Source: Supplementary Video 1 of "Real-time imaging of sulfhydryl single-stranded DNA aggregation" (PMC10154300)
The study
The authors use in situ liquid-phase transmission electron microscopy to film DNA molecules in buffer, and ask what sulfhydryl (-SH) end groups and disulfide bonds do to the behaviour of single-stranded DNA (ssDNA).

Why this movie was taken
It shows the ssDNA without sulfhydryl groups, the comparison for the sulfhydryl-modified DNA in other movies. Synthetic ssDNA (59 nucleotides; the text gives 5 µM) in phosphate-buffered saline is sealed as a layer about 100 nm thick between two 10 nm silicon nitride membranes. There are no cells and no dye or label: this is a single greyscale panel of transmitted electrons, where material that scatters electrons more looks darker. The background is grainy and the contrast of DNA in liquid is low. Electron dose rate 60 e⁻ Å⁻² s⁻¹. The movie plays 6 times faster than real time; the methods mention one frame per second, but no clock is printed. Scale bar 20 nm.

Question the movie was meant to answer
What do unmodified ssDNA molecules look like in liquid, and how do their shape, size and position behave over time?

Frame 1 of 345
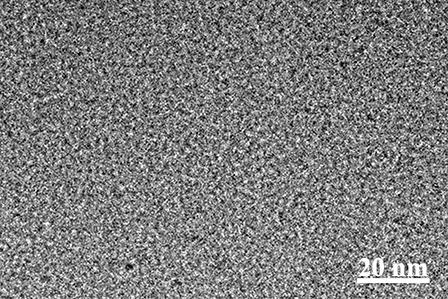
The system is a purified polymer in buffer: synthetic 59-nucleotide DNA single strands with no sulfhydryl ends. Each has a flexible, negatively charged sugar-phosphate backbone carrying bases that can stack or pair briefly. Fully stretched, such a strand would span roughly 35-40 nm. In phosphate-buffered saline, salt screens the charge repulsion, so from other work it should be a fluctuating coil several nanometres across. Without thiols, strands cannot link through disulfide bonds, leaving only weaker contacts such as stacking, partial pairing and adsorption to the silicon nitride. The movie asks what shape, size and mobility the strands have under those weaker forces alone.

At 5 µM, this field through 100 nm of liquid should hold only about three strands on average. A freely diffusing strand would cross it in well under a millisecond, so any strand sharp enough to see is probably held or slowed near a membrane.

At the start, no chain or coil can be confidently told from the grain. One compact, dense spot about 2 nm wide lies near the lower left edge; it could be a tightly folded strand, but also a salt or membrane particle. Its behaviour over time, including any response to the beam, may help decide.

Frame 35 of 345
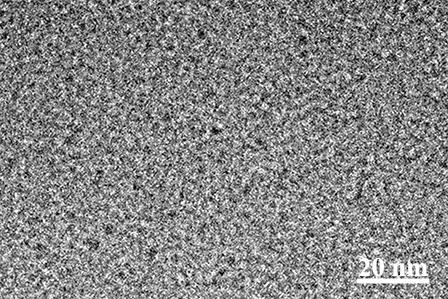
The DNA, if these spots are strands, is held on the silicon nitride as separate compact globules about 2-3 nm across, with no chain or network. About thirty can be made out, roughly ten times the number expected in solution, so the surface has probably gathered strands. The grain coarsens within the first few frames, as a focus change would make it, so most were probably there already. In other work a 60-base strand in 100 mM salt has a radius of gyration near 3.5 nm [PMC9694696], so these bodies are tighter than a free coil, or only their densest parts show. Salt or beam-made particles remain possible.

The globules travel about 10 nm together, left and up, at a steady 0.3 nm per frame, so the window drifts while surface forces hold the strands. They are not rigidly pinned: individual globules stray from the shared path, typically by about 2 nm.

At lower left, two globules about 5 nm apart at the start close in and, from about frame 27, read as one rounder body about as dark as the two together. The strands have met, or overlap in projection from opposite membranes. Without thiols, only weak contacts should hold them.

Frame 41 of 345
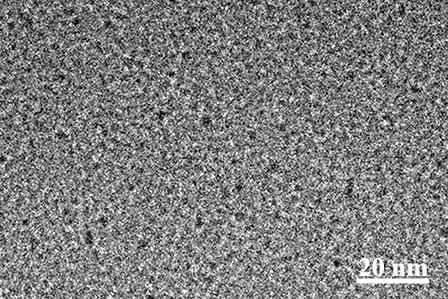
The presumed DNA globules remain held on the drifting membrane, moving together by about 2-2.5 nm, mostly left and slightly up. The central one, a lower-left one and another below and right of centre keep nearly the same spacing; individual differences are mostly below 1 nm in so short a time, consistent with surface adsorption.

The lower-left body is the most informative. It arose when two neighbours closed in, and it now stretches from round to about 4 nm long, while its total darkness stays near that of two globules. It is therefore probably two strands side by side, their common axis turning upright, rather than one strand unfolding. Whether they touch or only overlap in projection cannot be told.

Other globules darken and fade between views, including one left of the central globule. Image noise alone produces fluctuations of this size, so this is no evidence that strands loosen, reorient or arrive. No thiol is available to lock the touching pair, and nothing here shows a bond; the lasting surface attachment is the firmer finding.

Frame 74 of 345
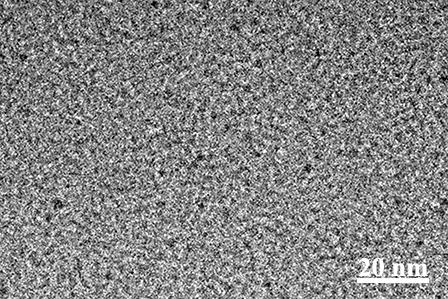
The two strands that seemed joined at lower left come apart again. Their shared body is stretched until about frame 51, then resolves into two globules, about 3 nm apart near frame 56 and nearly 5 nm apart by frame 74. They had read as one body for roughly 25 frames and now lie along a different axis from the one on which they met. If they truly touched, the contact was weak and reversible, as expected without thiols; crossing on opposite membranes would look the same.

The presumed strands are still carried by window drift, about 12 nm left and up. The lower member of the pair and a globule well to its right stay about 73 nm apart, yet other globules depart from the shared path, typically by 1.5 nm and by up to nearly 4 nm. Adsorption is therefore firm enough to keep a strand on the membrane, but loose enough to let it creep.

The central globule persists near where drift should carry it, within about 3 nm, so it shows no loss to detachment or beam damage. The globules show no general growth, which gives no support to salt or beam-made particles enlarging.

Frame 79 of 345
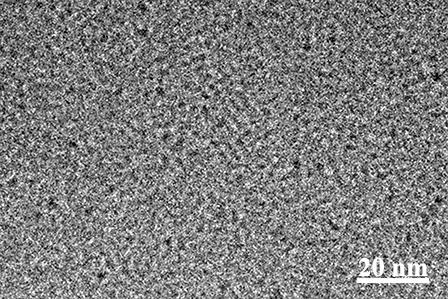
The presumed DNA globules remain adsorbed as separate, compact bodies over this short interval. They move about 2 nm together, mainly leftward, with individual departures mostly below half a nanometre, so the steady window drift dominates and creeping along the surface has little time to show.

The two lower-left strands that had come apart stay apart. The upper is the darker; the lower is faint and lost in single views, but a weak dark body remains about 5 nm away and keeps pace with its partner. Its fading is therefore no sign of detachment or fusion, and the upper one's apparent stretching is within what noise produces.

Drift is also bringing fresh surface into view. Near the right edge, two close pairs enter, with members about 4 nm and 3 nm apart; in any one view often only one member of each is clear. Strands can evidently lie this close without merging. Neither pair has grown, so nearness alone forms no visible link here. That fits strands lacking thiols, though surface attachment could also hold neighbours apart.

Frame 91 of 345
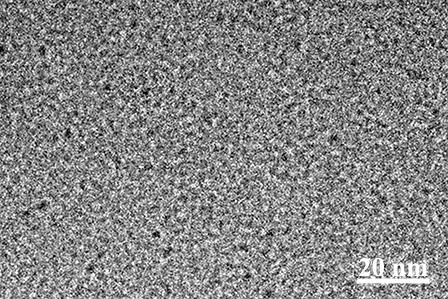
The presumed DNA globules remain separate and adsorbed, and their motion is still mainly shared. Globules at lower left, below and left of centre and at upper left each shift about 2.5-4 nm leftward, at the same steady pace as before. Allowing for that drift, individual strands stray by about 0.7 nm, and a few by 2-3 nm, so they creep slightly on the surface.

The two lower-left strands stay about 5 nm apart, the fainter one clear again in the last two views. Its alternating clarity is no more than the noise gives and need not mean loosening or recompacting.

Toward the right, two close pairs have come into view with the drift. One has members about 3.5 nm apart and the other about 4 nm. Each pair is resolved over the interval even though single views often show only one member, so both are neighbours rather than momentary contacts. Neither joins or grows, as expected if unmodified strands make no lasting bond. The members may simply be anchored where they landed, so adsorption alone could also keep them apart.

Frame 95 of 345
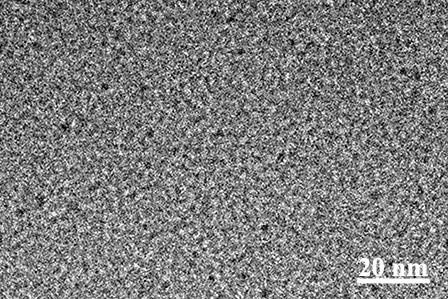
The presumed DNA globules are still held as compact, separate bodies, and most shift slightly up and leftward. The lower-left globule, one in the left part of the field and one below and right of centre each move about 1-2.5 nm, close to the 1.2 nm expected from steady window drift over so few frames.

A globule just right of centre stays within about 1 nm. It is dense and round midway, then fainter and more elongated, and one near the right edge also sharpens and then fades. Noise changes other parts of the field by as much, so these changes do not show a strand compacting or loosening.

The faint neighbour beside the lower-left globule remains about 5 nm away, and toward the upper right two spots about 4 nm apart stay distinct. Neither pair merges or grows, so proximity alone produces no visible joining here; surface adsorption could still be preventing it.

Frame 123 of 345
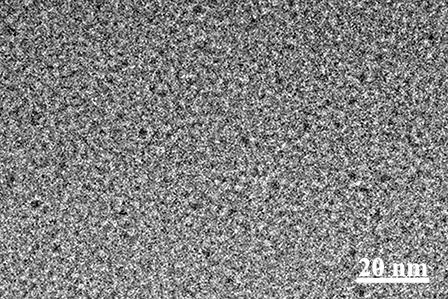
The presumed DNA strands creep along the surface while the window carries all of them about 10 nm left and slightly up. The globule just right of centre and one in the left part of the field keep about 60 nm between them to within 1-1.5 nm, but they are among the quieter ones. Other globules depart from the shared path, typically by 1.7 nm and by up to nearly 5 nm. Two at the right draw together from about 11.5 to just under 9 nm, while a close pair lower down widens from about 4 to over 6 nm. Movement both toward and away from neighbours looks like independent wandering, not attraction.

This holding with slow creep suggests weak, renewable contacts between each strand and the silicon nitride, such as stacking or ion-bridged backbone contacts; that is a guess.

The faint member of the lower-left pair nears the edge at 6-6.5 nm from its partner and is carried out of view by about frame 106, so its disappearance needs no detachment or fusion. The globule right of centre darkens and fades but stays where drift should carry it, within noise. No chain or lasting cluster forms.

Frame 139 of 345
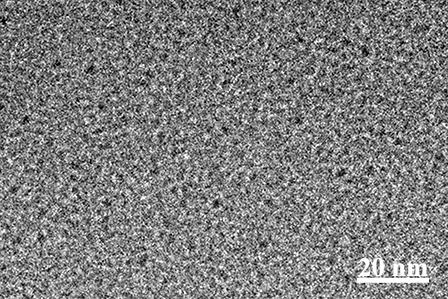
The presumed DNA globules remain compact, separate and held on the membrane, which carries them about 5 nm left and up at an unchanged pace. Individual strands depart from this by about 1 nm, some by 2-3 nm, so one that seems nearly stationary is creeping against the drift rather than showing that the drift has slowed.

The lower-left globule was already close to the left edge and is carried out of view by about frame 127. Its disappearance therefore says nothing about detachment, beam damage or fusion.

Other apparent arrivals are strands that were present already. The globule below centre can be followed through the whole interval, and so can the two at upper left, which lie about 10 nm apart and are only intermittently clear in single views. The noise alone accounts for this coming and going.

At lower right, two faint neighbours remain about 4-6 nm apart without joining. No chain or lasting cluster forms, which fits strands with only weak contacts, though surface attachment could also slow or prevent their meeting.

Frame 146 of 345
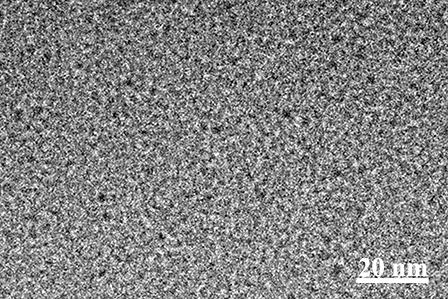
The presumed DNA globules remain compact, separate and held to the membrane, though each is visible only intermittently. The one beside the left edge and the one below centre both fade and reappear about 2-2.5 nm farther left and slightly up. That matches the steady window drift, so fading does not mean detachment. One toward the upper right also moves leftward by about 3 nm over several views.

The dense globule right of centre and a neighbour about 7-8 nm away also persist through the interval, as does the one below centre, even where a single view loses them. Their changes in darkness are no larger or longer-lived than those of the empty background. The frames therefore give no evidence of strands loosening, reorienting or detaching; spots seen only once may not be DNA at all.

At lower right a larger, darker globule has come into view with the drift, about 5-6 nm from a faint neighbour. No globule grows, joins another or extends into a chain. Without thiols this is expected, but surface capture could equally keep strands apart.

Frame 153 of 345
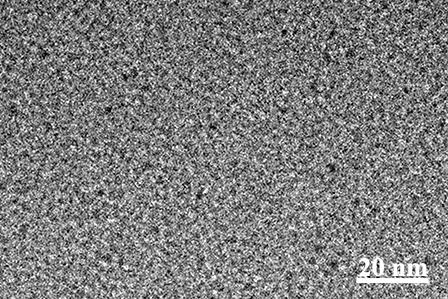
The presumed DNA globules are still held to the membrane, which moves them about 2 nm left and up. Individual departures are mostly about half a nanometre, so the surface keeps hold of the strands while they creep only slightly.

Three strands at lower right form the closest group. A large, dark globule lies about 6 nm from a faint one and about 9.5 nm from a third above them. Single views show one member, then another, then two together, but the three keep their places. What could look like one strand hopping is better explained by separate bodies seen through noise, without any need for alternate loosening and recompacting.

Right of centre, another pair stays about 7 nm apart. None of these neighbours visibly grows or joins. For strands that lack thiols, this closeness has produced no link during the interval. The larger globule might be a bigger strand conformation, two strands together or a different particle; its size alone cannot say.

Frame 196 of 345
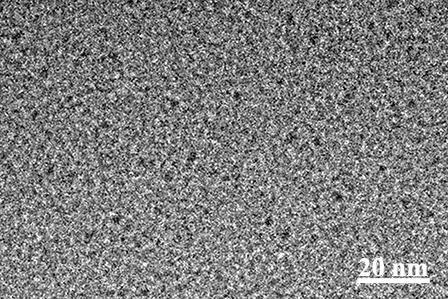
Strands meet again on the surface. At lower right, a faint globule and a larger, darker one close from about 6 nm to about 4 nm by frame 165, touch or overlap near frame 168, and from about frame 172 only one body is clear. Its darkness soon returns to roughly that of the larger globule alone, so this may be a contact followed by loss or masking of the fainter strand; lasting fusion is not established.

The third strand of this group also approaches the large one, from about 9.5 to 5.5 nm, and then stays separate. Right of centre, two globules close from 7 to about 5 nm and open again to 7 nm. The apparent backward spring of one globule there is this pair seen alternately through noise.

All are carried about 12.5 nm left and up by window drift, but individual strands depart from it, typically by 2 nm and by up to nearly 5 nm. The approach and retreat look like a slow random walk of adsorbed strands. No chain forms: without thiols, meeting has not produced a visible growing assembly.

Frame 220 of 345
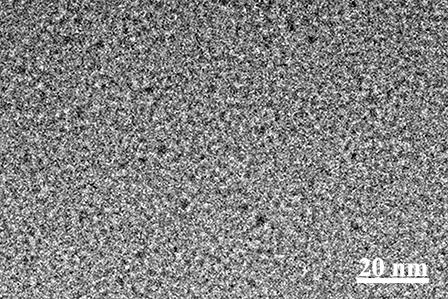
The presumed DNA globules are carried about 7.5-8.5 nm left and slightly up by the drifting membrane, while individual strands stray by about 1 nm and some by more than 2 nm.

The pair below centre has stopped approaching. Its members are about 6 nm apart early on, about 5.5 nm late and nearly 6 nm at the end, so they neither join nor separate. The central globule and its fainter neighbour also keep about 7-8 nm between them; their alternating clarity is within noise.

Near the bottom, left of centre, two other globules do come together. They are clearly separate near frame 202, about 4 nm apart, then narrow the gap, and at the end read as one dense body. This is contact or overlap in projection, and its duration is still unknown.

The dense globule right of and below centre is intermittent in single views but remains where drift should carry it. Strands can thus meet while others lie just as near and do not, as slow independent wandering would produce. Without thiols, weak stacking or pairing is the only contact expected.

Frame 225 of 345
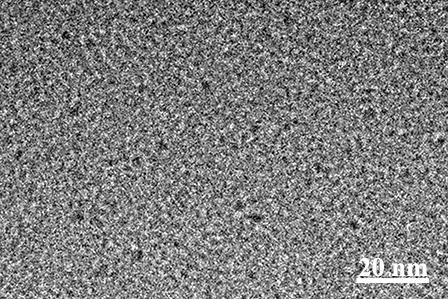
The presumed DNA globules stay compact and adsorbed over this short interval, moving only about 1-2 nm, mainly leftward, at the usual drift rate. The pair below centre shows in nearly every view, its members about 6 nm apart, neither joining nor separating appreciably. The lower one is the larger and darker of the two on average. Its brief change to about 4 nm long, and the swings in which member looks denser, are no more than the noise produces, so they do not show strands reorienting or unfolding.

The lower-right globule fades, then returns within about 1 nm, so its fading was not detachment. One at lower left holds its place, with a fainter neighbour about 5 nm away.

Near the bottom, left of centre, the two globules that drew together still read as one dense body, slightly elongated by the end. They may be strands touching through weak contacts, or strands on opposite membranes overlapping. No chain or sustained growth appears.

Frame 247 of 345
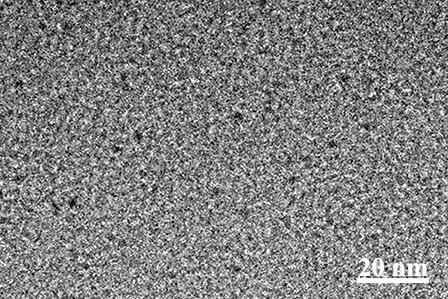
Neighbouring strands move apart on the surface. The pair below centre widens steadily from about 6 to nearly 10 nm, both members remaining visible, far beyond the uncertainty in locating them. They had lain about 5.5 nm apart for tens of frames without joining, so any attraction was too weak to hold them. As they separate, the lower, larger globule lags behind the drift and the upper runs ahead.

The pair near the bottom, left of centre, also resolves again. Its joined body stretches near frames 229-238 and shows two globules by about frame 241, after reading as one for roughly 20 frames. If the strands touched, the contact was reversible, as expected without thiols.

The lower-left pair stays about 5-5.5 nm apart. The neighbour's disappearances are within noise, and its repeated return confirms a second held body. Two globules left of centre also remain separate, about 7-8 nm apart.

Window drift continues at its steady pace, about 6.5-7 nm over the interval. Separations amid approaches elsewhere suggest independent creeping on the membrane rather than gathering. No chain forms.

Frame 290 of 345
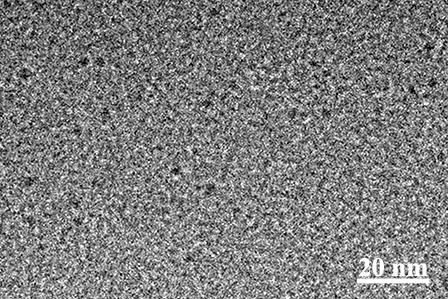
The two lower-left strands come together. Their separation falls from about 5.5 nm to 4 nm near frame 258 and 2-3 nm by frame 264; by about frame 272 they form one compact, rounder body. Its total darkness is about that of the two globules before, so neither has detached. From about frame 276 the body lengthens, and at frame 290 it is still elongated, as if the strands lie side by side. This is a contact or an overlap in projection lasting at least 24 frames; weak stacking or pairing could hold touching strands for a while, and so could chance during slow creep.

The pair below centre, which had just moved apart, does not return. Its members remain 9-10 nm apart and reach about 11 nm at the end, with the right-hand one the larger. Nearness earlier produced no lasting association.

The membrane carries all of them about 12 nm left and up at the steady rate, while individual strands depart from it, typically by about 2 nm and by up to 4 nm. Adsorbed strands therefore meet and part by slow surface motion. No chain or sustained growth appears.

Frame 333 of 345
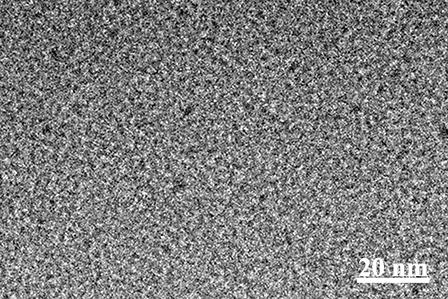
The two joined strands at lower left come apart again. Their elongated body resolves into two globules by about frame 296, and they are some 4-5 nm apart before the drift carries the left one out of view near frame 310 and the other near frame 330. They had read as one body for close to 30 frames. A disulfide-like lasting link would not be expected to part this way; weak contact, or overlap on opposite membranes, would.

The pair below centre stays apart, about 11-12.5 nm. The left member is fainter but remains present, and the right-hand one keeps its larger size; their swings in darkness are within noise.

All globules jump together by about 4.5 nm, mostly downward and slightly right, between frames 318 and 319, then resume drifting left and up. A step shared by the whole field within one frame is a displacement of the stage or image, not DNA motion. Between such shared movements, individual strands still stray by about 1.5 nm, a few by 4-5 nm.

One upper-left globule's neighbour drops out early without the partner enlarging. No chain forms.

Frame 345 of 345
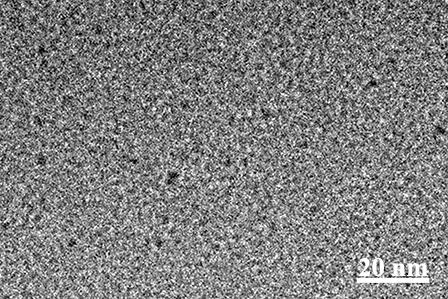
The presumed DNA globules end the movie compact, separate and still adsorbed. The right-hand member of the pair below centre moves about 2.5 nm left and up and the upper-left globule about 3.5-4 nm, close to the 3 nm of steady window drift; individual departures are mostly below 1 nm.

The right-hand member remains the largest and darkest body in this part of the field. Its faint or irregular outline in single views is within noise, so it is no evidence of unfolding. The small, faint left member is still present about 12 nm away. The two were once about 5.5 nm apart and have separated without joining.

Farther left, three globules about 10 nm from one another persist through the interval, although single views lose them in turn, so no fusion or detachment is needed.

The system ends as it began, as isolated globules about 2-3 nm across with no chain or lasting cluster. Strands creep on the membrane and sometimes meet, but the clearest meetings reversed. Without thiols that is expected; overlap of strands on opposite membranes, and the identity of the globules as DNA, remain open.

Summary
Unmodified 59-mers lack thiols for disulfide links, leaving only stacking, partial pairing and surface adsorption to hold them. No clock is printed, so I give frame numbers.

After a focus change in the first few frames, about 30 compact globules can be made out at once, falling to about 20 near the end as a sparser region drifts in at lower right. The whole field moves left and slightly up at a steady 0.3 nm per frame, with one shared jump of about 4.5 nm between frames 318 and 319. Beneath this drift the globules are held on the membrane but creep slowly.

Creeping brings some strands together. At lower left, two read as one body from about frame 27, stretch, and part by frame 53. A pair near the bottom joins near frame 220 and parts by 241. Another lower-left pair joins near frame 266 and parts by 296. A meeting at lower right near frame 168 ends with one body visible and its outcome unclear. The pair below centre approaches to about 5.5 nm (frames 187-217), never joins, and separates to about 12 nm by the end. No chain or lasting cluster forms.

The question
If the globules are strands, unmodified ssDNA looks like isolated, compact bodies, about 1.8 nm wide at half depth and about 2-3 nm overall; a few, such as the right-hand one below centre, are larger. Width shows no trend, though imaging blur probably sets part of it. Apparent stretching at frames 41 and 276-290 is best read as two bodies side by side.

Position changes in two ways: shared drift, and individual wandering of about 1 nm in 10 frames, 2 nm in 40 and 3 nm in 80, well above the locating error once noise is averaged. This looks like a slow random walk on the surface, billions of times slower than a free 60-mer [PMC9694696] if a frame is about one second.

The clearest meetings reversed, as expected without thiols. In the sulfhydryl comparison (Supplementary Video 2) the globules are wider, about 2.5 nm, and wander less, about 1.3 nm in 40 frames, though focus, density and surface history may differ. Unlabelled contrast cannot prove that any globule is DNA, and projection cannot separate contact from overlap on opposite membranes.

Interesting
1. Meetings last about 20-30 frames and then reverse. Two globules creeping independently at the measured rate would need about that long to pass through each other's width, so no attraction is required. The total darkness is roughly conserved in the two lower-left meetings, so both bodies probably remain. Confidence in meeting and parting is high; in molecular contact, low. Test with tilted views to find which membrane each strand is on, and by measuring contact times with and without thiols or a reducing agent.

2. The globules are remarkably compact. A 60-base strand has a radius of gyration near 3.5 nm in 100 mM salt [PMC9694696], while a dry 59-mer packed as a sphere would be about 3 nm across. The spots could be tightly folded strands, only their dense parts, fragments, or salt. Frame-to-frame fading is no larger than background noise, so it does not report folding. Confidence in compactness is moderate; in identity, low. Test with DNA-free buffer, several strand lengths and heavy-atom-labelled strands.

3. There are about ten times more globules than expected in solution, and some stay visible for most of the movie. Silicon nitride probably concentrates strands; particles near such windows often diffuse orders of magnitude slower than in bulk [PMC13235647]. The beam could also crosslink or pin them. Adsorption is likely; the beam's role is a guess. Test by varying dose, passivating the membrane, and measuring unexposed adsorption by fluorescence.

